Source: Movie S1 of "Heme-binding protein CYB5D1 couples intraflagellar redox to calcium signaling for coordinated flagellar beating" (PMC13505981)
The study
The authors work with the two-flagellated green alga Chlamydomonas reinhardtii and ask how CYB5D1, a flagellar protein with a cytochrome b5-like (heme-binding type) domain, relates to redox state, calcium and the coordination of the two flagella (called cis, nearer the eyespot, and trans, farther from it).

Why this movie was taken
It is the untreated comparison of three strains, one cell per panel: left, CC125 (wild type); middle, cyb5d1 (null mutant); right, D58G (cyb5d1 mutant expressing CYB5D1 with the D58G point change). Cells are immobilized in 1% agarose and express the calcium sensor MatryoshCaMP6s, anchored along the flagellar axoneme. Green is presumably its GCaMP6s signal, brighter when calcium rises; the sensor's orange reference is not evident. The caption says confocal; the text says STED microscope. 61 frames, printed clock 0 to 20 s (about 0.33 s per frame). Each panel has its own scale bar, length not stated. Cis and trans are not labelled.

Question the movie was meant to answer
Does the calcium signal in the two flagella of each cell change over time, where and how often, and does this differ between strains?

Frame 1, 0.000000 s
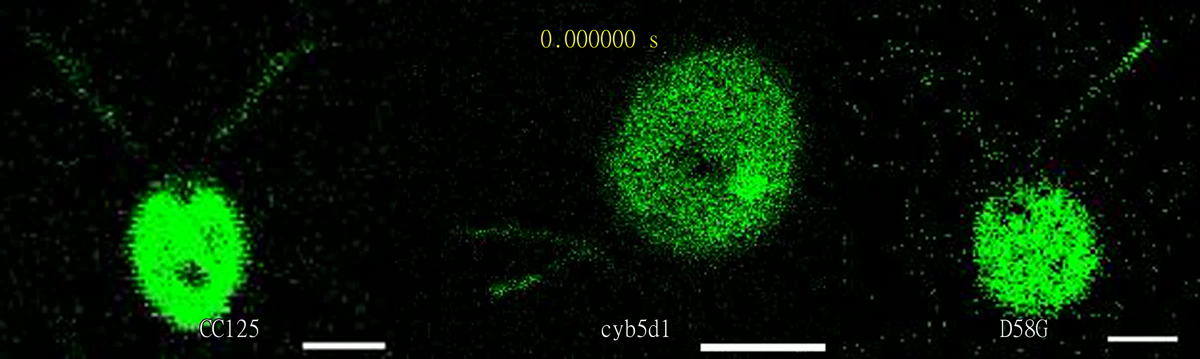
Each Chlamydomonas cell swims with two flagella, whose axonemal dyneins slide microtubule doublets to make bends. Calcium entering through flagellar membrane channels is known from other work to adjust these motors; the cis and trans axonemes respond differently to it, which helps the cell steer. MatryoshCaMP6s, tethered along the axoneme, reports calcium close to the motors. The experiment asks whether untreated flagella generate calcium changes, and whether losing CYB5D1, or altering its residue 58, changes where and how often they occur.

At this first moment, the wild-type cell holds low calcium signal in both flagella, which are similarly faint along their lengths. The flagella already look less even in the other two cells: in cyb5d1 the sensor is stronger over the outer stretch of one flagellum, and in D58G it is strongest near one tip while the partner is barely detectable. These could be local calcium elevations, but uneven sensor loading or a flagellum tilting out of focus would look the same, so only change over time can decide. The cell bodies' strong signal, including the bright patch in cyb5d1, probably mixes unassembled sensor with autofluorescence, and brightness cannot be compared across strains as calcium level.

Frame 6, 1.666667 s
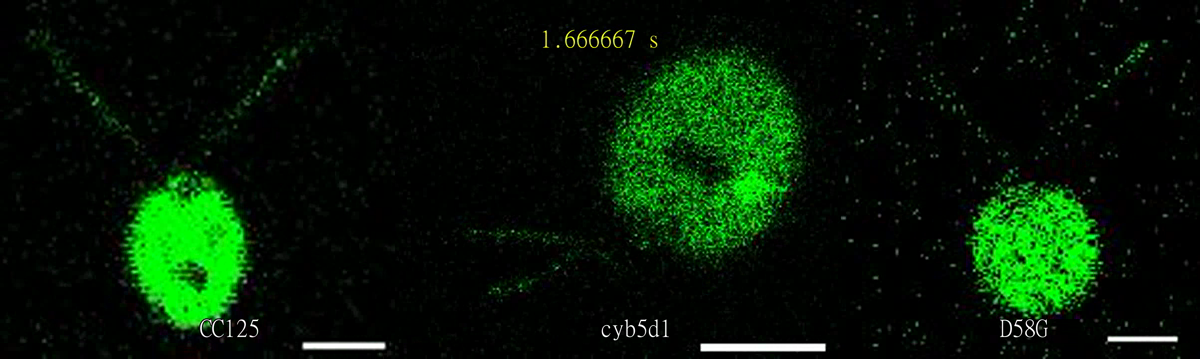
The cyb5d1 flagellum loses its outer signal early: most of the bright stretch fades within about a third of a second, the rest by 0.67 s, and it does not return by 1.67 s, while its partner stays faint. Because that stretch changed, fixed uneven sensor loading cannot explain it alone. It could be the tail of a calcium elevation, with calcium being pumped out or diffusing away. However, GCaMP6s usually releases calcium more slowly, so such a quick drop could also be a slight tilt out of focus.

In D58G, one flagellum keeps its outer part strongest, fluctuating until about 1.33 s and weaker at 1.67 s, which may likewise be a local elevation subsiding. Its partner is only patchily traceable throughout and shows no trend, so it reports no calcium change of its own. Wild-type flagella stay low, with only flicker. All the flagella hold nearly constant shapes rather than sweeping out a beat, so the agarose probably restrains them and these signals cannot yet be linked to motor output.

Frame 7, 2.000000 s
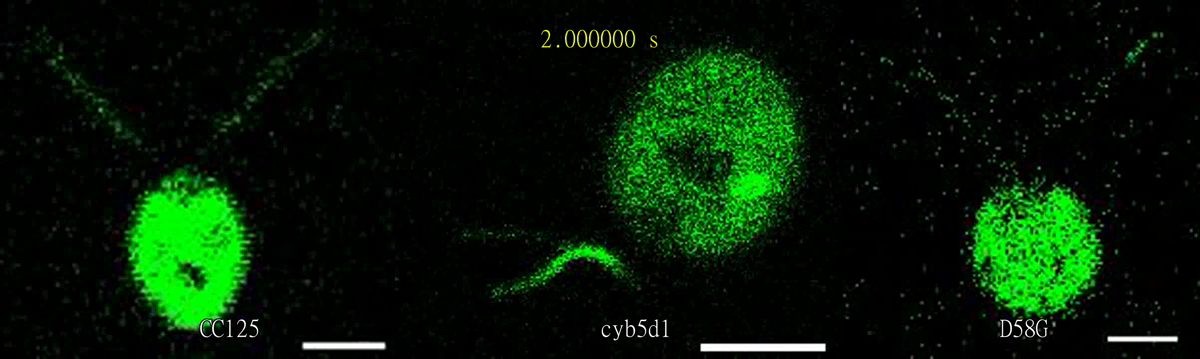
The cyb5d1 cell now shows its clearest calcium event so far, confined to one flagellum. Within a single 0.33 s interval, the flagellum goes from barely traceable to strongly lit over its arch and cell-facing stretch, while its outermost fifth barely rises above its earlier trace. Its partner stays faint. Calcium probably entered through channels in this flagellum's membrane and bound the axonemal sensor. GCaMP6s can rise this fast, and because the tip has not yet joined in, the elevation probably began in the arch or nearer the cell rather than at the tip, although one frame cannot show whether it is spreading.

The one-sidedness suggests the two flagella can raise calcium separately, as reported for other Chlamydomonas cells (PMC9891718), though which is cis or trans is unknown. The faint trace beforehand roughly followed the same curve, so a new bend is not established. Movement into focus may contribute, but is less likely to explain so large an increase along most of the flagellum.

Both wild-type flagella remain low, and D58G retains only its weak signal near one tip, so neither shows a comparable event.

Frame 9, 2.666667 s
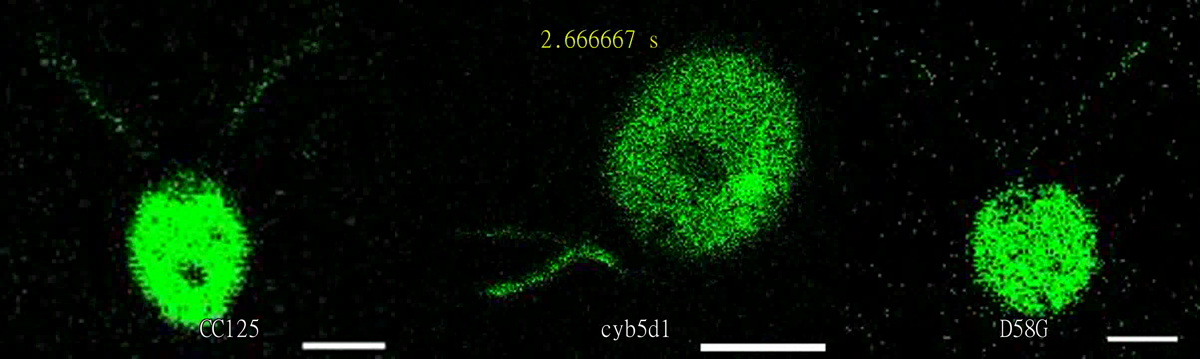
The cyb5d1 flagellum's calcium rise now spreads toward the tip while its arch recovers. From 2.0 s the arch and cell-facing stretch lose more than half their signal by 2.67 s, yet the outer third brightens by about two thirds at 2.33 s and holds that level at 2.67 s, ending about as strong as the arch. A tilt would not easily brighten one end as the other fades along an unchanged path, so a true calcium transient is more likely than a pass through focus.

Calcium therefore reaches the distal part later, either by diffusing along the axoneme from the arch or because distal channels open in turn; in other work the channel CAV2 is concentrated distally (PMC9891718). At the arch, removal, probably by membrane pumps, and diffusion outward together lower calcium, while GCaMP6s releases it slowly. The flagellum keeps its arched shape, so no bending response is evident.

The partner remains faint, so the event stays one-sided. Wild-type flagella remain low, and D58G keeps only its weak outer signal.

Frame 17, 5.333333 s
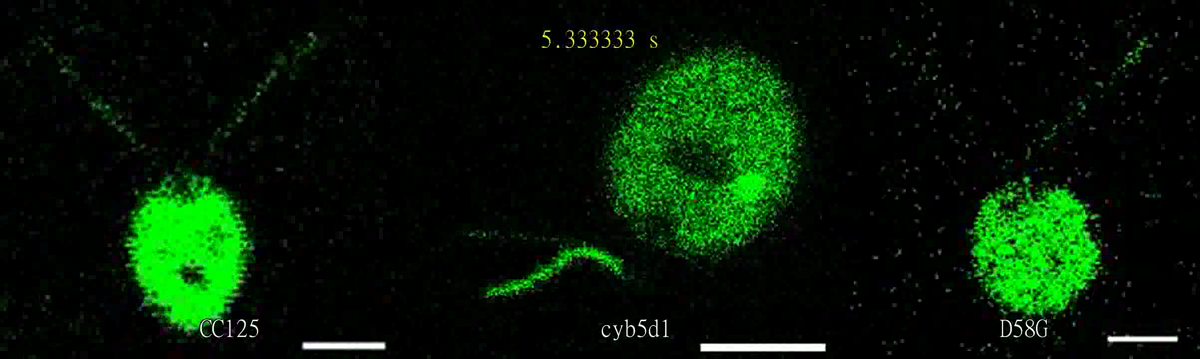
The cyb5d1 flagellum is generating calcium transients repeatedly. After the first has fallen to about a third of its height at 3.0 s, the same flagellum fires a second full transient at 3.33 s, as strong as the first and lit from tip through arch. It then declines to a barely traceable line by 5.0 s and fires a third, again along most of its length, at 5.33 s. Each rise is abrupt and each decline takes about a second, as expected if channels open briefly, calcium is then cleared and GCaMP6s releases it slowly. The second began before the first was cleared, so full recovery is not needed before calcium can rise again. The constant arch makes focus drift a weaker explanation.

The partner stays faint through all three events. Because the two flagellar membranes are continuous with the cell membrane, a shared depolarization should reach both, so gating or clearance probably differs locally. During the second recovery the outer stretch dims before the arch.

In D58G, the more visible flagellum brightens at 4.0 s over the stretch nearest the cell, then fades there over about a second. This could be a small proximal calcium elevation or a tilt. Wild-type flagella stay low. With one cell per strain, the contrast is only suggestive.

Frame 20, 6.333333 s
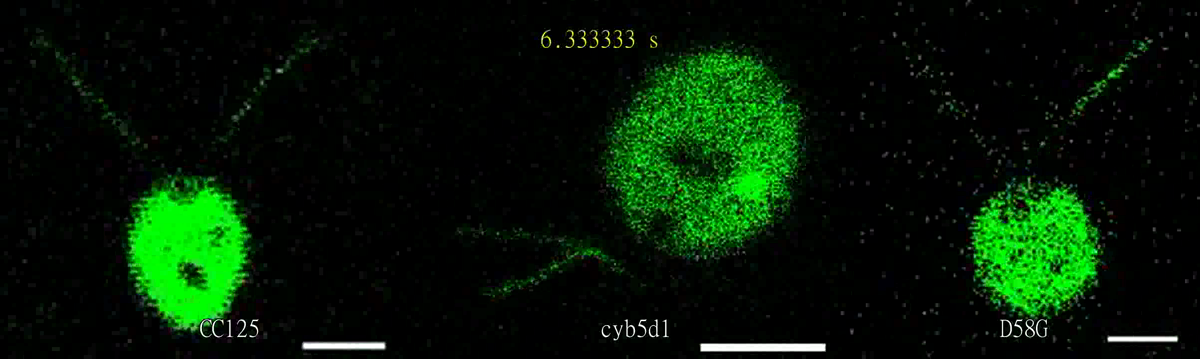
The cyb5d1 flagellum is clearing its third strong calcium transient while the D58G cell starts a smaller one. In cyb5d1 the signal falls stepwise from 5.33 s to a weak trace by 6.33 s, halving in about 0.6 s. GCaMP6s releases calcium slowly, so calcium itself may have dropped sooner. The whole length dims together, with the arch slightly the last to fade, whereas in the first event the arch dimmed while the tip was still rising. With no consistent order, removal along the whole flagellum, probably by membrane pumps, fits better than drainage from the base.

In D58G, the middle stretch of the more visible flagellum brightens within one 0.33 s step at 5.67 s, stays raised through 6.0 s and is slightly weaker by 6.33 s; the tip itself gains little. This is its clearest rise so far, suggesting local calcium entry along part of the flagellum, although a tilt into focus is harder to exclude for a modest change. Its partner becomes only faintly traceable.

Wild-type flagella stay low, and the cyb5d1 partner shows no comparable transient.

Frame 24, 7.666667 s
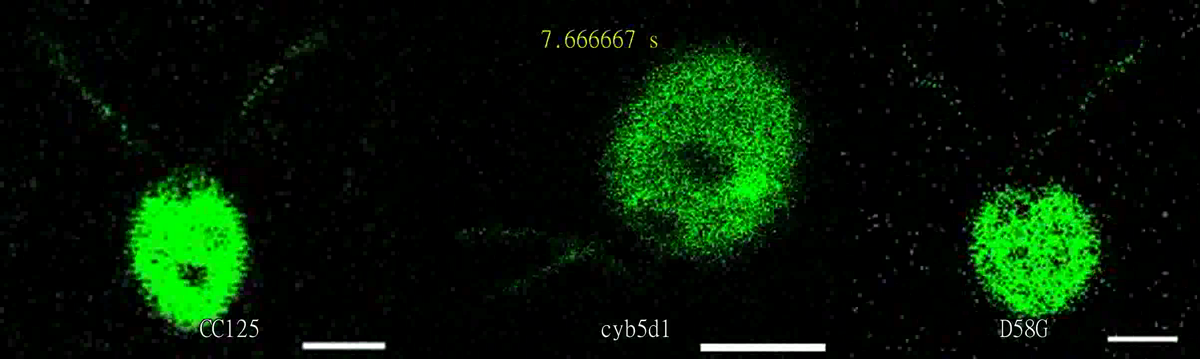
Both active flagella return to low calcium, so this is a recovery interval. In cyb5d1, the flagellum that fired three times drops to a faint trace by about 7.0 s and stays there, apart from a slight brightening beside the arch at 7.67 s, where the partner overlaps it. Removal, probably by membrane pumps, has therefore outpaced entry. The earlier peaks were 1.33 and 2.0 s apart, but none has followed 2.3 s after the last one, so firing does not keep to a fixed clock.

The D58G flagellum keeps its middle stretch raised through 7.0 s, then dims over the next two frames to a sparse trace. Lasting more than a second, this smaller elevation probably reflects continued or repeated entry plus slow GCaMP6s release. The flagellum stays traceable along the same line as it dims, which favours calcium decline, although a slight tilt remains possible.

The wild-type flagella show only patchy flicker, with no sustained rise.

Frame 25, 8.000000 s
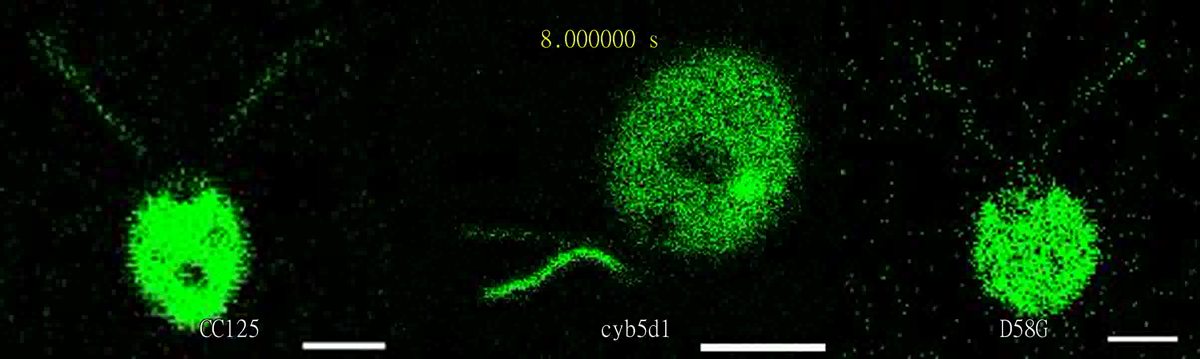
The cyb5d1 flagellum fires a fourth strong calcium transient, again without its partner. From a faint trace, it becomes brightly lit from the arch to the tip within one 0.33 s step, so calcium probably entered along much of its length or spread faster than the frames can follow. The stretch nearest the cell brightens less than the rest, as in the earlier events. Fewer channels there could explain this, as CAV2 lies distally in other work (PMC9891718), but so could loss of calcium into the cell body or a base tilted out of focus.

The strong rises come at 2.0, 3.33, 5.33 and 8.0 s, so the intervals lengthen from 1.3 to 2.0 to 2.7 s. Firing is repetitive but slowing, perhaps because channels reopen less readily or the trigger is weakening; three intervals cannot separate these. The lit flagellum follows its earlier arched path, so no new bending response is clear.

Wild-type and D58G flagella remain low, with only flicker.

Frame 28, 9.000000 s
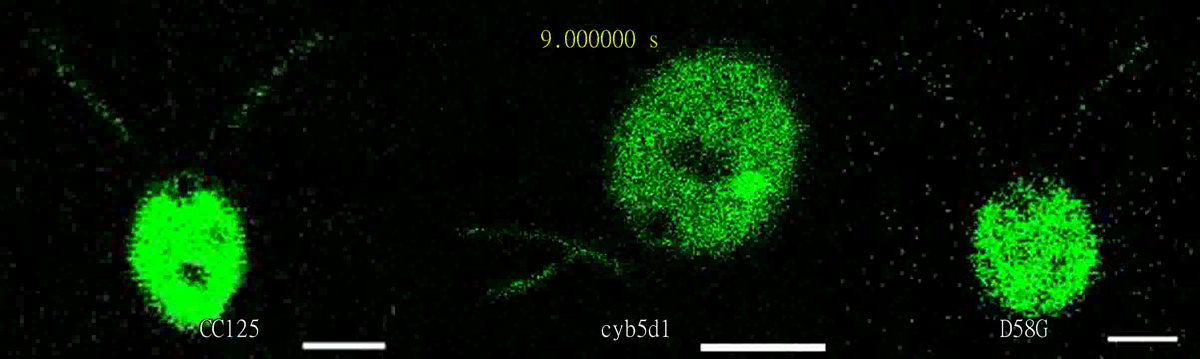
The cyb5d1 flagellum is clearing its fourth calcium transient, about as fast as it cleared the third. Its signal falls in each step from 8.0 s to a weak trace by 9.0 s, halving in about 0.5 s, with no rebound. Such repeatable recovery suggests that removal still works without CYB5D1, probably through membrane pumps, and that the rise in calcium is what recurs. Slow GCaMP6s release may set much of this one-second decline, so calcium itself could have dropped sooner.

Arch and outer stretch fade together at first; by 9.0 s a short outer segment is slightly the strongest. The order has varied between events, so this gives little evidence for directional clearance.

The partner can be followed inward until it meets the arch, a difference too small to call calcium entry. The two flagella overlap in projection there, so some of the proximal signal I assigned to the active flagellum may be its partner's.

Wild-type and D58G flagella show no sustained rise.

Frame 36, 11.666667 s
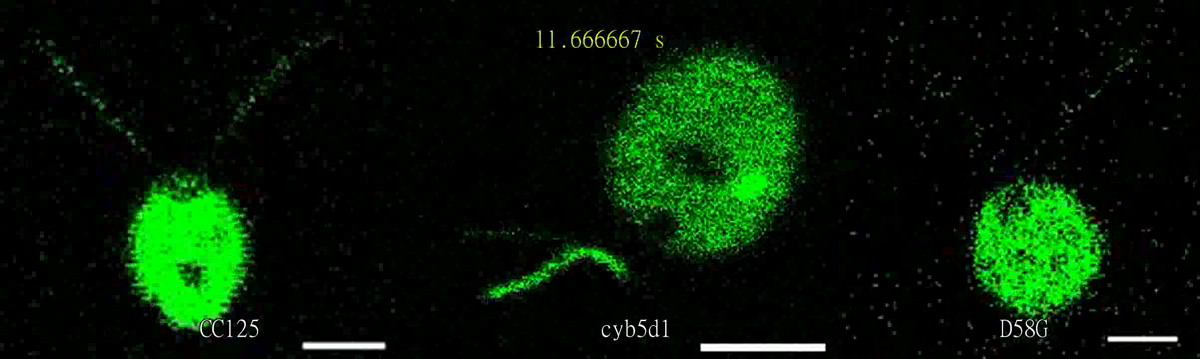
The cyb5d1 flagellum fires a fifth strong calcium transient, and this time its spread is partly resolved. After resting near baseline, the flagellum brightens modestly midway between tip and arch at 11.0 s. By 11.33 s the rise extends to the tip while the arch and the stretch nearest the cell stay dim, and by 11.67 s the whole visible length is much brighter, including that proximal stretch. The elevation probably began in the outer half, away from the tip itself, spread first to the tip and then reached the base by diffusion or by opening more channels. CAV2's distal enrichment in other work (PMC9891718) fits an outer start, but the first event began nearer the cell, so the starting place is not fixed. A tilt could contribute.

The basal stretch is now the brightest it has been in any event, which makes a simple shortage of sensor there a poor explanation for its weaker earlier signals. The partner stays faint, so spread along one flagellum still does not trigger its neighbour.

The interval between peaks is now about 3.7 s, the longest so far. Wild-type and D58G flagella show only flicker.

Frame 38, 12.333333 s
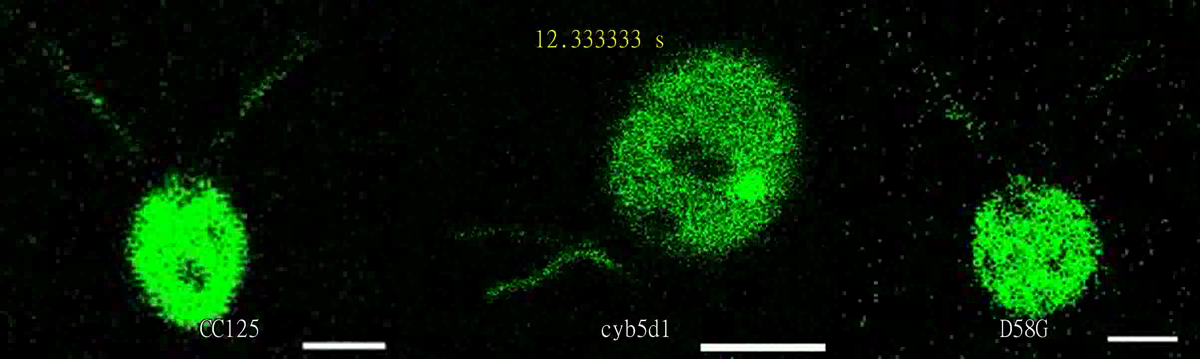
The cyb5d1 flagellum is clearing its fifth calcium transient without a new rise. Its signal drops at each of the two steps after the 11.67 s peak, yet tip and arch are still lit at 12.33 s. The decline resembles earlier recoveries, so membrane pumps probably still remove calcium while GCaMP6s lags. The stretch nearest the cell, the last to light up, loses its continuous signal as the rest dims. Calcium may drain into the cell body there, or less may have arrived, but a small tilt would look similar. The partner stays faint.

In D58G, the previously dim flagellum brightens at 12.0 s over a short stretch just on the cell side of mid-length, and that stretch is equally bright at 12.33 s. This could be a small local calcium elevation, and would be the first in this flagellum, but two noisy frames cannot exclude a move into focus. The partner stays weak.

Wild-type flagella show only flicker and slight shifts in position, without a sustained rise.

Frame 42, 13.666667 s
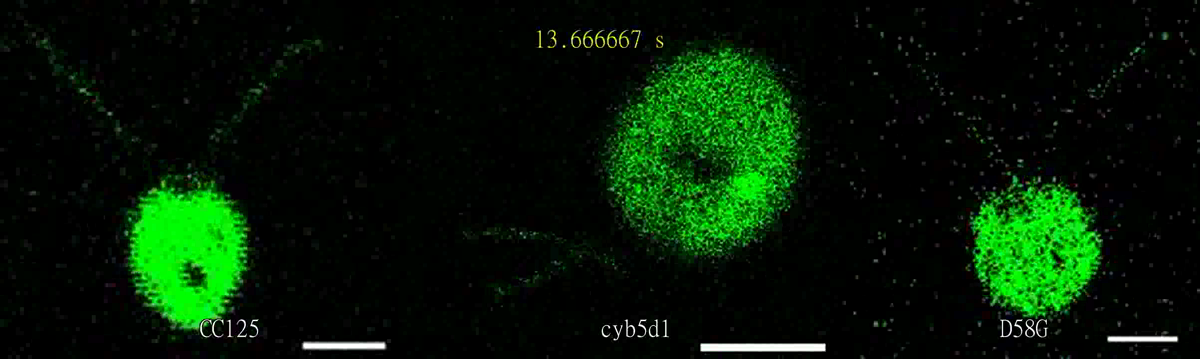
The cyb5d1 flagellum finishes clearing its fifth calcium transient and rests near baseline. Its arch and outer stretch are still traceable at 12.67 s, then weaken to a patchy line by 13.0 s and stay faint, without a rebound. Most of the signal is again lost within a little over a second of the peak. This supports effective calcium removal without CYB5D1, although slow GCaMP6s release still hides the true clearance time. By 13.67 s the flagellum is no brighter than its partner, which remains weakly traceable up to their overlap. The large difference between them is therefore present during transients, and resting calcium need not differ.

In D58G, the local brightening near mid-length fades over about a second, through 12.67 and 13.0 s, with a one-frame return slightly nearer the cell at 13.33 s, and leaves a thin, faint line by 13.67 s. A gradual fade confined to one stretch suits a small, local calcium elevation, although a tilt of that stretch is not excluded. Its partner shows only fluctuating distal signal.

Wild-type flagella stay low and evenly weak, with no transient.

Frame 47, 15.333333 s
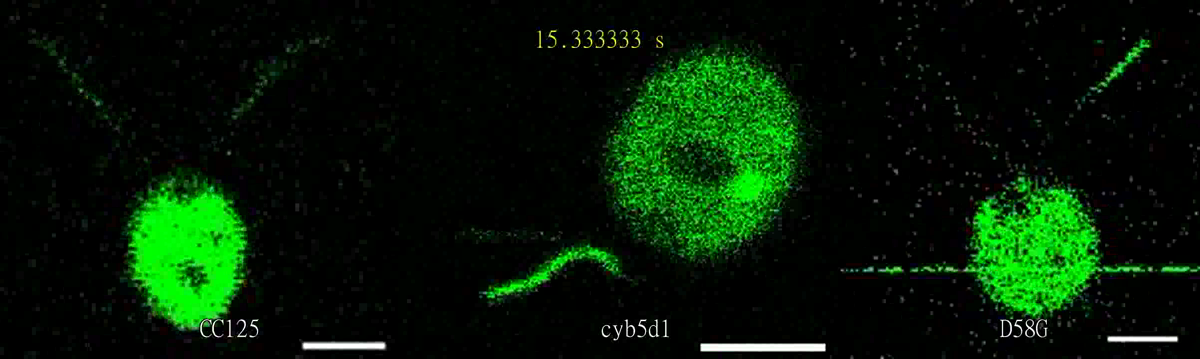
The cyb5d1 flagellum fires a sixth strong calcium transient, again alone. It rests near baseline through 15.0 s, then lights from tip through arch within one 0.33 s step, tapering toward the cell. Unlike the fifth event, no gradual start is resolved, so calcium either entered along most of the length or spread between frames. About 3.7 s separates this rise from the last peak, matching the previous interval, so firing has slowed since the first events, when peaks came 1.3 to 2.7 s apart. The trigger is unknown. The partner stays faint, and the lit flagellum keeps its arch.

In D58G, the more visible flagellum raises calcium again, now over its outer third to the tip: signal jumps at 14.0 s, holds at 14.33 s, dips at 14.67 s, then reaches its strongest level by 15.33 s. The previous rise lay mostly along the middle, so the active stretch shifts, as if different channels along the flagellum open at different times. A tilt remains possible. The line crossing the cell body at 15.33 s is probably a scan artefact.

Wild-type flagella show only low flicker.

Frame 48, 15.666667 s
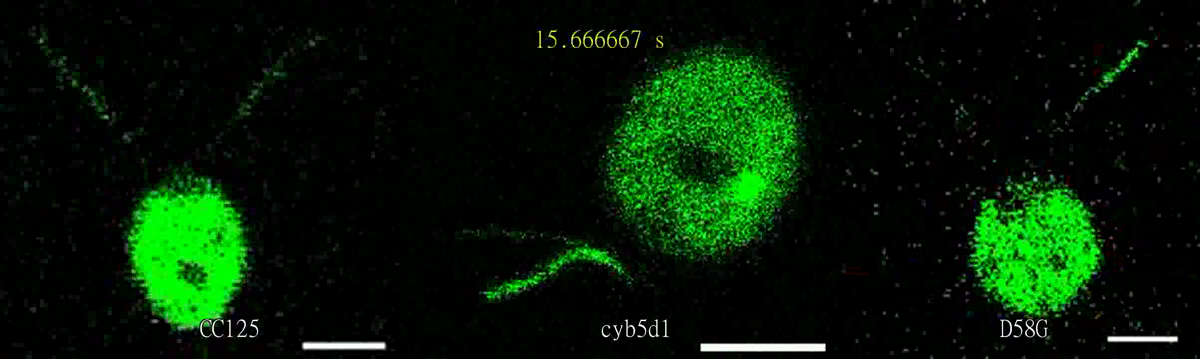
The cyb5d1 flagellum has passed the peak of its sixth calcium transient and is starting to recover. Within 0.33 s its outer stretch and arch dim but stay well above baseline, as expected once entry slows, removal takes over and GCaMP6s releases calcium with a lag. The stretch nearest the cell does not dim with the rest: its signal now reaches slightly farther toward the base. Calcium may still be spreading proximally, as the fifth event suggested, but one faint step could also be a small tilt. The partner can be followed inward to the arch, as at 9.0 s during the fourth recovery, but its signal stays within its usual noise, so this gives no evidence of calcium entry there.

In D58G, the outer part of the active flagellum weakens from its strongest level but remains raised. The line across the cell body is gone after one frame, confirming a scan artefact. Wild-type flagella are slightly easier to trace, within their usual flicker.

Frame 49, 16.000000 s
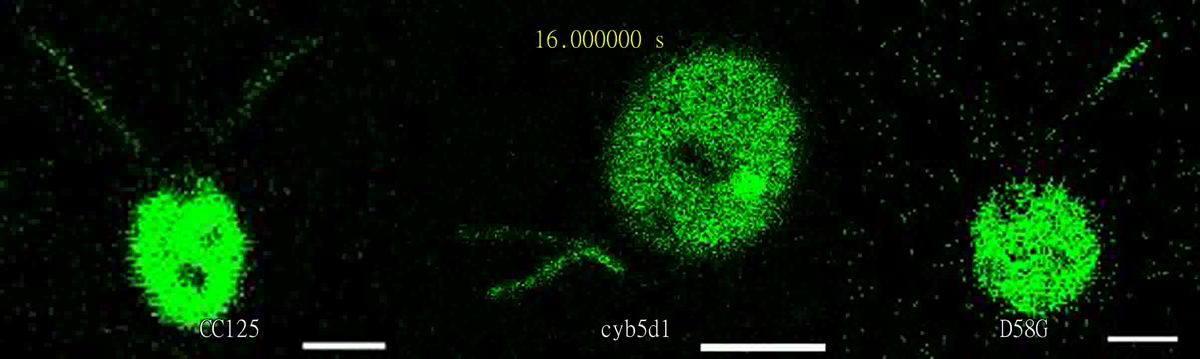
The cyb5d1 flagellum continues to clear its sixth calcium transient. Its outer stretch loses most of its signal in this 0.33 s step, and the arch dims too, while the stretch between arch and cell holds up best. Pumps and slow GCaMP6s release can explain the overall fall. The lag near the base fits calcium reaching it late or leaving it more slowly, but the faint extension toward the cell at 15.67 s has gone, so continued proximal spread is not supported. The partner is still weakly traceable to the overlap and may add to the signal there, though it shows no transient of its own.

In D58G, the active flagellum's outer third stays about as strongly raised as one frame earlier, while the stretch behind it dims, so the elevation is contracting toward the tip rather than subsiding evenly. Entry there probably continues.

One wild-type flagellum is now traceable almost to the cell. Other faint flagella gain slightly in the same frame, which points to the recording being refreshed rather than to calcium.

